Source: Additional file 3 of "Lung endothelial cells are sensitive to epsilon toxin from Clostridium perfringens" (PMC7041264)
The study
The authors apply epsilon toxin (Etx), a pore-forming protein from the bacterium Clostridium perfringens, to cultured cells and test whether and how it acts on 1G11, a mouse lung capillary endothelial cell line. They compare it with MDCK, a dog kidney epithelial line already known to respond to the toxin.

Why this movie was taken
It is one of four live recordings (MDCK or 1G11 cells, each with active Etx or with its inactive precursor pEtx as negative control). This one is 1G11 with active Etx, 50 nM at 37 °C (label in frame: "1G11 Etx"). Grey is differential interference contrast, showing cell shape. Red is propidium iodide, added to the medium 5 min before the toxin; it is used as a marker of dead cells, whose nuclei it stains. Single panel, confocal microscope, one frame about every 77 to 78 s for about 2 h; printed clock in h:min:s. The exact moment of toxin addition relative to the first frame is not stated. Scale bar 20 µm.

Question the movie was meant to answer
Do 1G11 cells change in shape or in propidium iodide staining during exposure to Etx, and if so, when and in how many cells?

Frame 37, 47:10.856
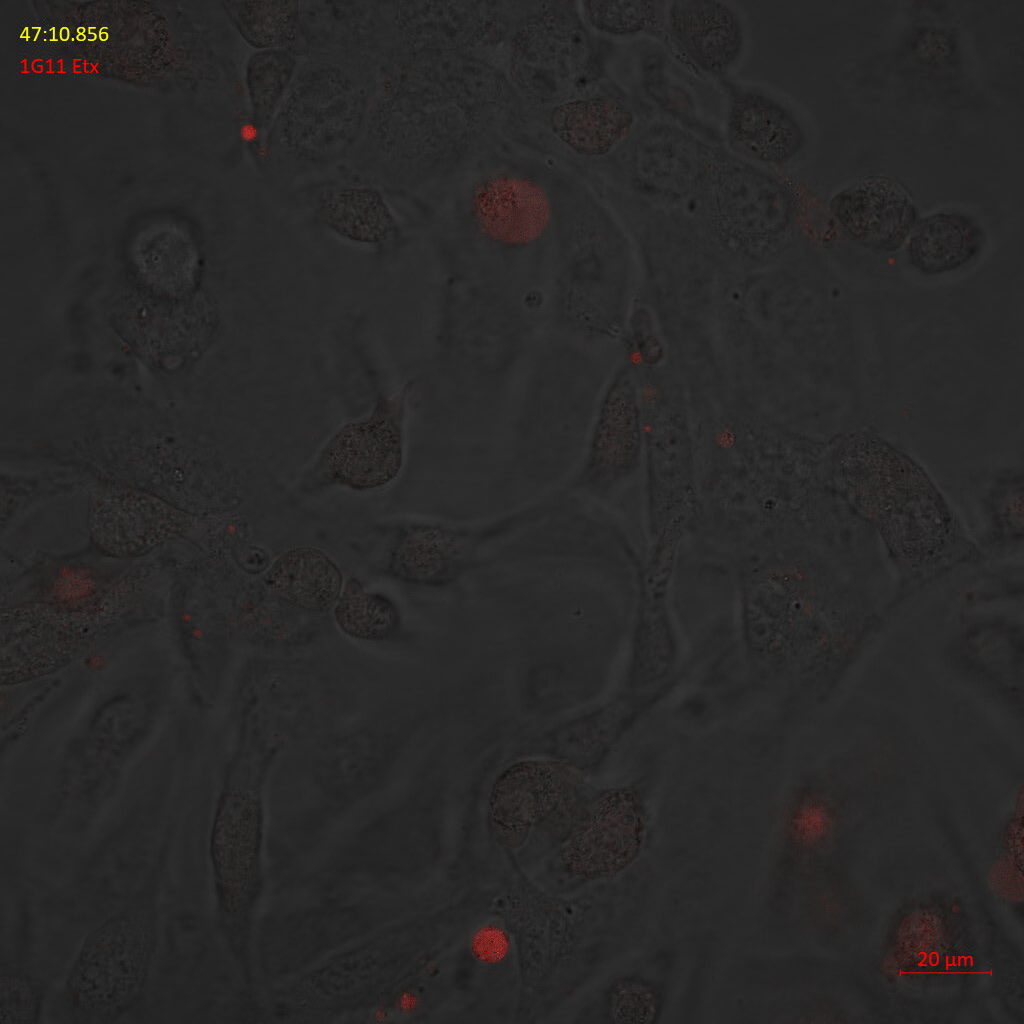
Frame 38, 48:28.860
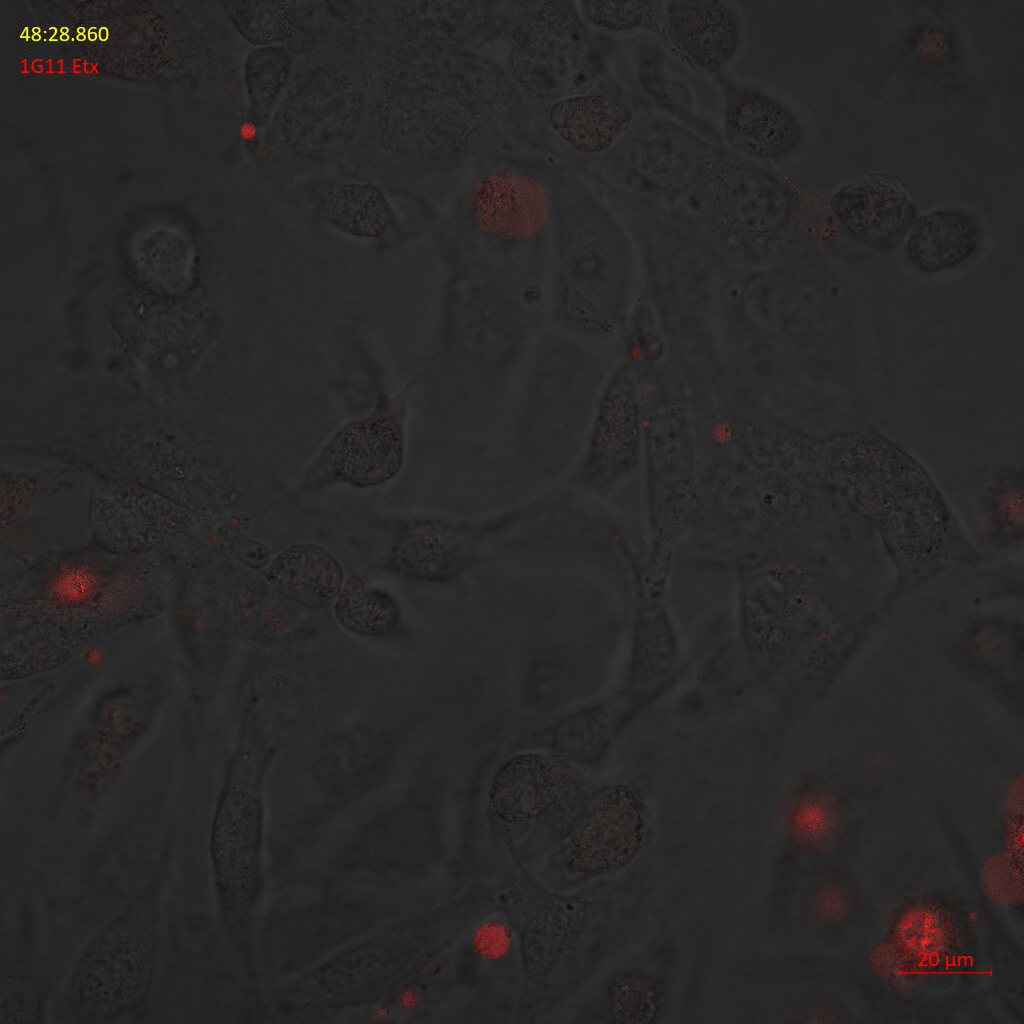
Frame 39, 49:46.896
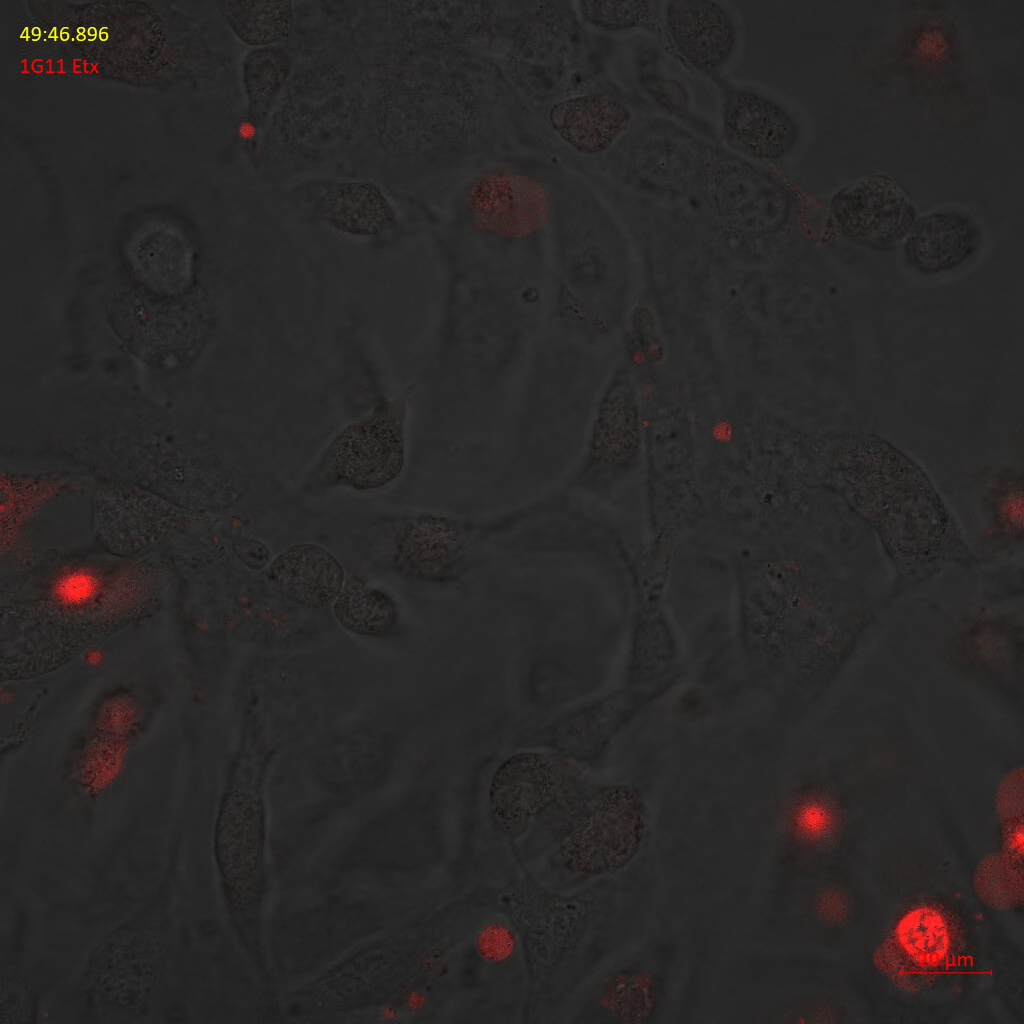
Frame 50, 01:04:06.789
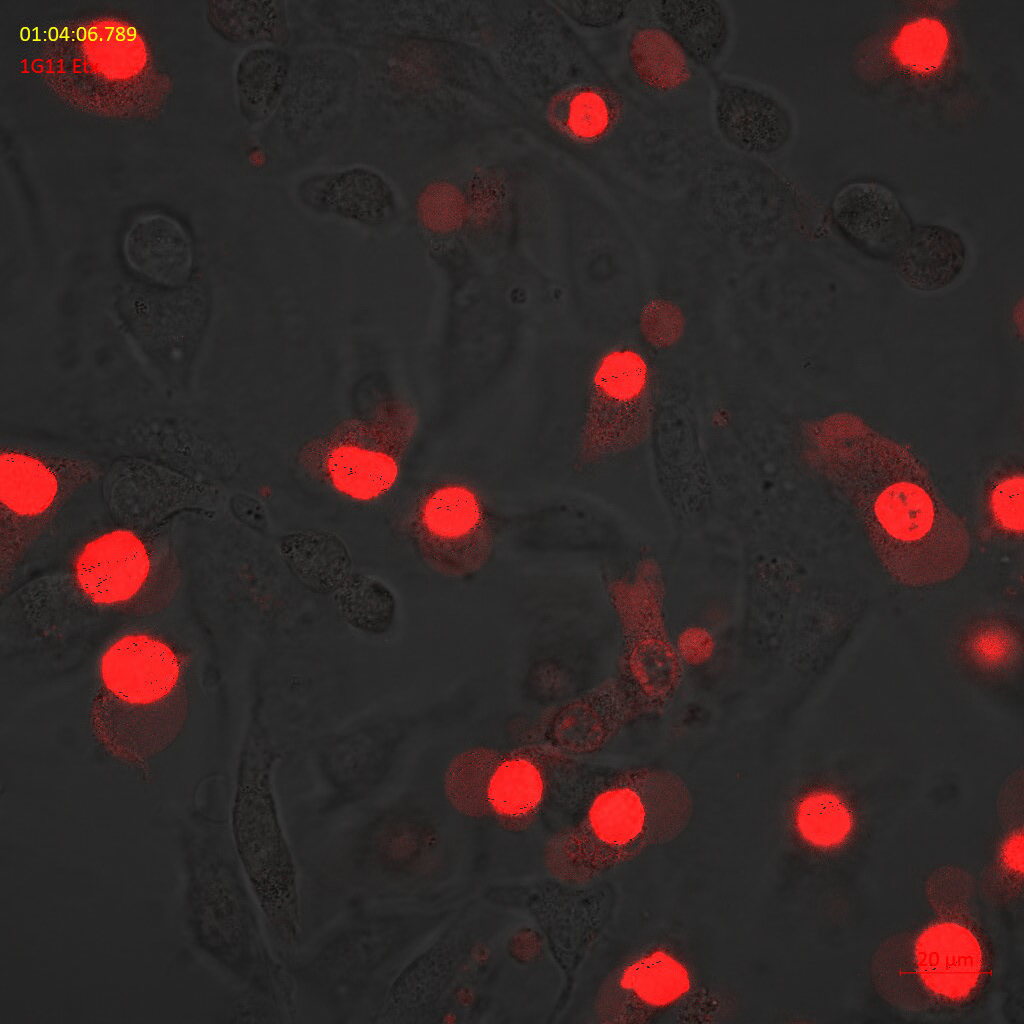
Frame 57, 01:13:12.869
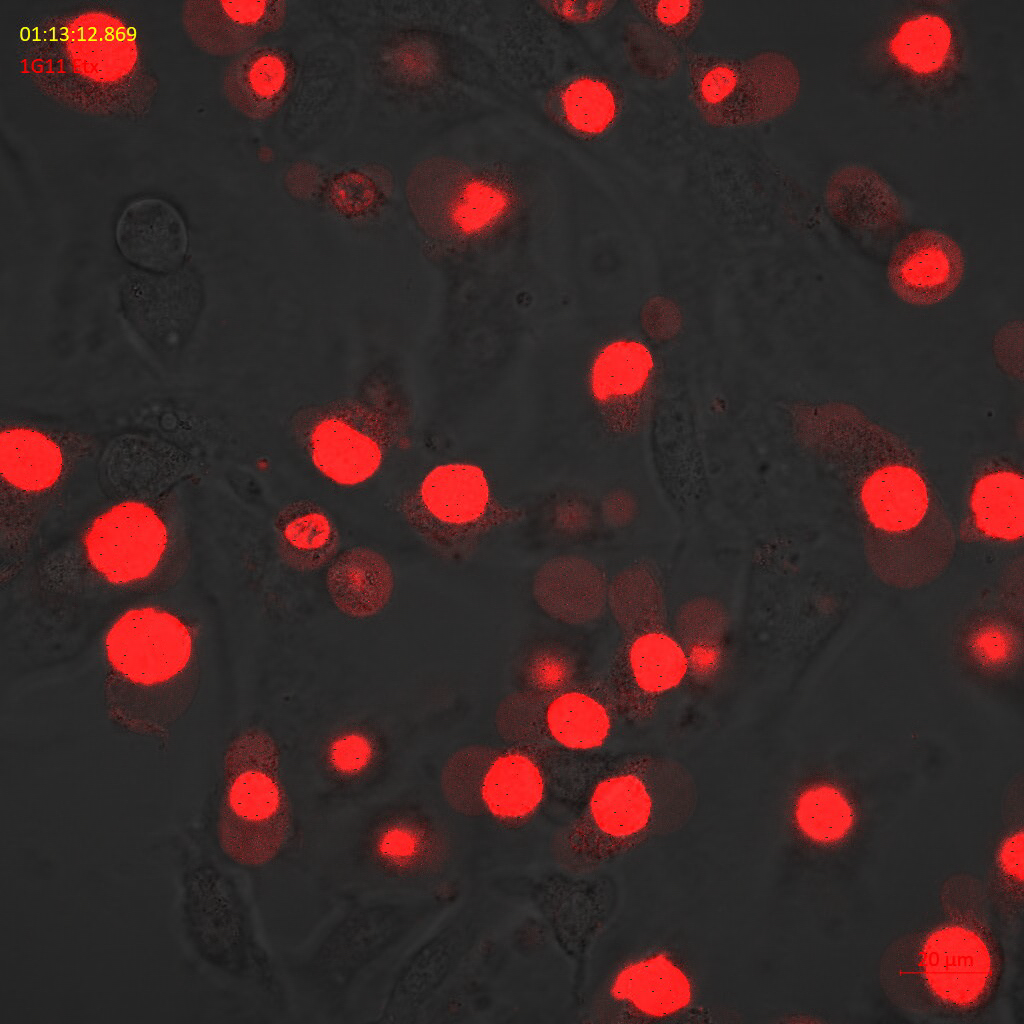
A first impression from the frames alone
A cell body throws a dye-filled balloon, fades, then balloons again and shows a filled nucleus about half an hour later. Frames: a stained swelling appears by frame 29, is lobed and bright at frame 31 and is one smooth balloon at frame 34. It fades through frames 37-47 with no filled nucleus. A second balloon rises at frames 49-52, and an intense core appears by frames 55-57. Established: damaged cells can wall off or shed leaky membrane. Inference: the first bleb may have been sealed off from the cell body, leaving a nucleus protected for about 30 min and a membrane still tight enough to inflate again. If so, permeability is local before it is cell-wide. Two overlapping cells failing in turn remains a real alternative.

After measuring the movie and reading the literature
Nucleus-free balloon stains and fades before nucleus fills
At one site among toxin-treated mouse endothelial cells, a balloon took up a dead-cell dye and faded with no stained nucleus, and about 26 minutes after it appeared a second balloon formed on the opposite side with a fast-filling nucleus while the first did not re-light; whether both came from one cell cannot be told from the movie.

The decisive tests, a z-stack, nuclear label or membrane dye, do not exist for this movie, so whether one cell or two objects are involved is untested. The sequence itself is real, at one site.

A granular body about 9 µm wide is dye-free until frame 28. At frame 29 a dye-filled bleb appears on its right, becomes a sphere and fades from 90 to 4 grey levels between frames 32 and 47 with no stained nucleus. At frame 49 a second bleb appears on the left, and a core beside the granules rises with it towards saturation. The first reader's "balloons again" is wrong in one detail: these are two balloons on opposite flanks. Through the second event the first stays at 3.5-5.7.

At 14 of 18 sites a nucleus saturated two to three frames after local dye first appeared; here it took about 25. Three sites gave 9 to 24 frames, probably through neighbouring dye. The simplest inference is that the first dye compartment was not in open contact with that DNA. It is not proof of sealing: an emptied bleb may be unable to report dye, and the second bleb also dimmed beside its nucleus.

All 8 red tracks that began before frame 37 faded without becoming a nucleus. Three are sizeable: the target, a strand beside two round cells that stayed unstained for 25 or more frames, and a bead formed from a long process. The other five are dots, and dots also appear and fade in MDCK cells with inactive toxin, so they say little about the toxin. The full double event occurs once in 8. I therefore lean to a nucleus-free fragment against a cell that failed later (about 50%). A bleb sealed off from its own cell (about 27%) stays open: the granules remain at the rim of the later nucleus, no gap is visible, and one cell carried a stained dot at its tail about 20 frames before its nucleus filled.

No balloon was seen in the 1G11 inactive-toxin movie; there is no second active-toxin 1G11 movie. The paper passages read report rounding, nuclear staining and timing only, and its 90-minute still hides the history. Damage confined to blebs is known for streptolysin O, and this group reports blebbing and vesicle release by epsilon toxin in HeLa cells. What is left as new is this sequence in one endothelial field.

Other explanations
(a) One cell whose first bleb was sealed off or shed (first reader): about 27%. For: granules at the later nuclear rim; no re-lighting; another dot at the tip of a cell's tail stained about 20 frames before that cell's nucleus (248,126), so dye can be local to one end. Against: granules seem stained in event 1, so the barrier would have to lie between granules and nucleus.
(b) Two overlapping nucleated cells: about 12%. The first nucleus should have filled, unless out of the confocal plane.
(c) Transient whole-cell leak then resealing: about 5%. Dye inside should have reached DNA.
(d) Bleb 1 still continuous but empty of nucleic acid and unable to report dye: about 5%. This means no re-lighting does not prove sealing; bleb 2 also fell from 52 to about 28 next to its filling nucleus, which shows a bleb can dim without evident sealing.
(e) Display, drift or focus artefact: about 1%; control patches nearly flat through the key frames and drift smooth.

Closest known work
Nearest: PMC3931818 (opened, passages): streptolysin O pores in organelle-free blebs of HEK cells, with the calcium/annexin response confined to the bleb while the cell body stays quiet. Same: permeability local before cell-wide. Differs: toxin, cell, readout; blebs repaired.
PMC11728497 (opened, passages): same group; Etx causes blebbing and vesicle release in MAL-HeLa cells after 20 min. Same: toxin, blebbing. Differs: HeLa; no staged dye entry in the passages read.
PMC6420883 (opened, passages): review; large blebs proposed to confine pore damage or be released.
PMC3667183 (abstract opening only): beta-toxin causes PI uptake in endothelial cells.
Left as new: only the sequence itself in one Etx-treated endothelial site, plus nucleus-free bodies staining first in this one movie.

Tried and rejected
First red ROI clipped the object; redone (8, 14). DIC averaging for an earlier nucleus was inconclusive (22). Decay tracking jumped to neighbours for two bodies; those stretches were discarded (22). Detector merges objects after about f40, so only its pre-37 count is used, checked by eye (16, 38). Distance to a later saturated nucleus: 7 of 8 early tracks have red above 150 within 13 µm between f44 and f66, and the eighth at f86, but the field is so full of stained nuclei that this does not show ownership and was dropped as evidence (38). Small fading dots occur in MDCK+pEtx (39), so dots were dropped as evidence for a toxin effect. Searches found no direct precedent for nucleus-free PI-positive Etx fragments (20, 21, 23-25, 29, 30, 35).

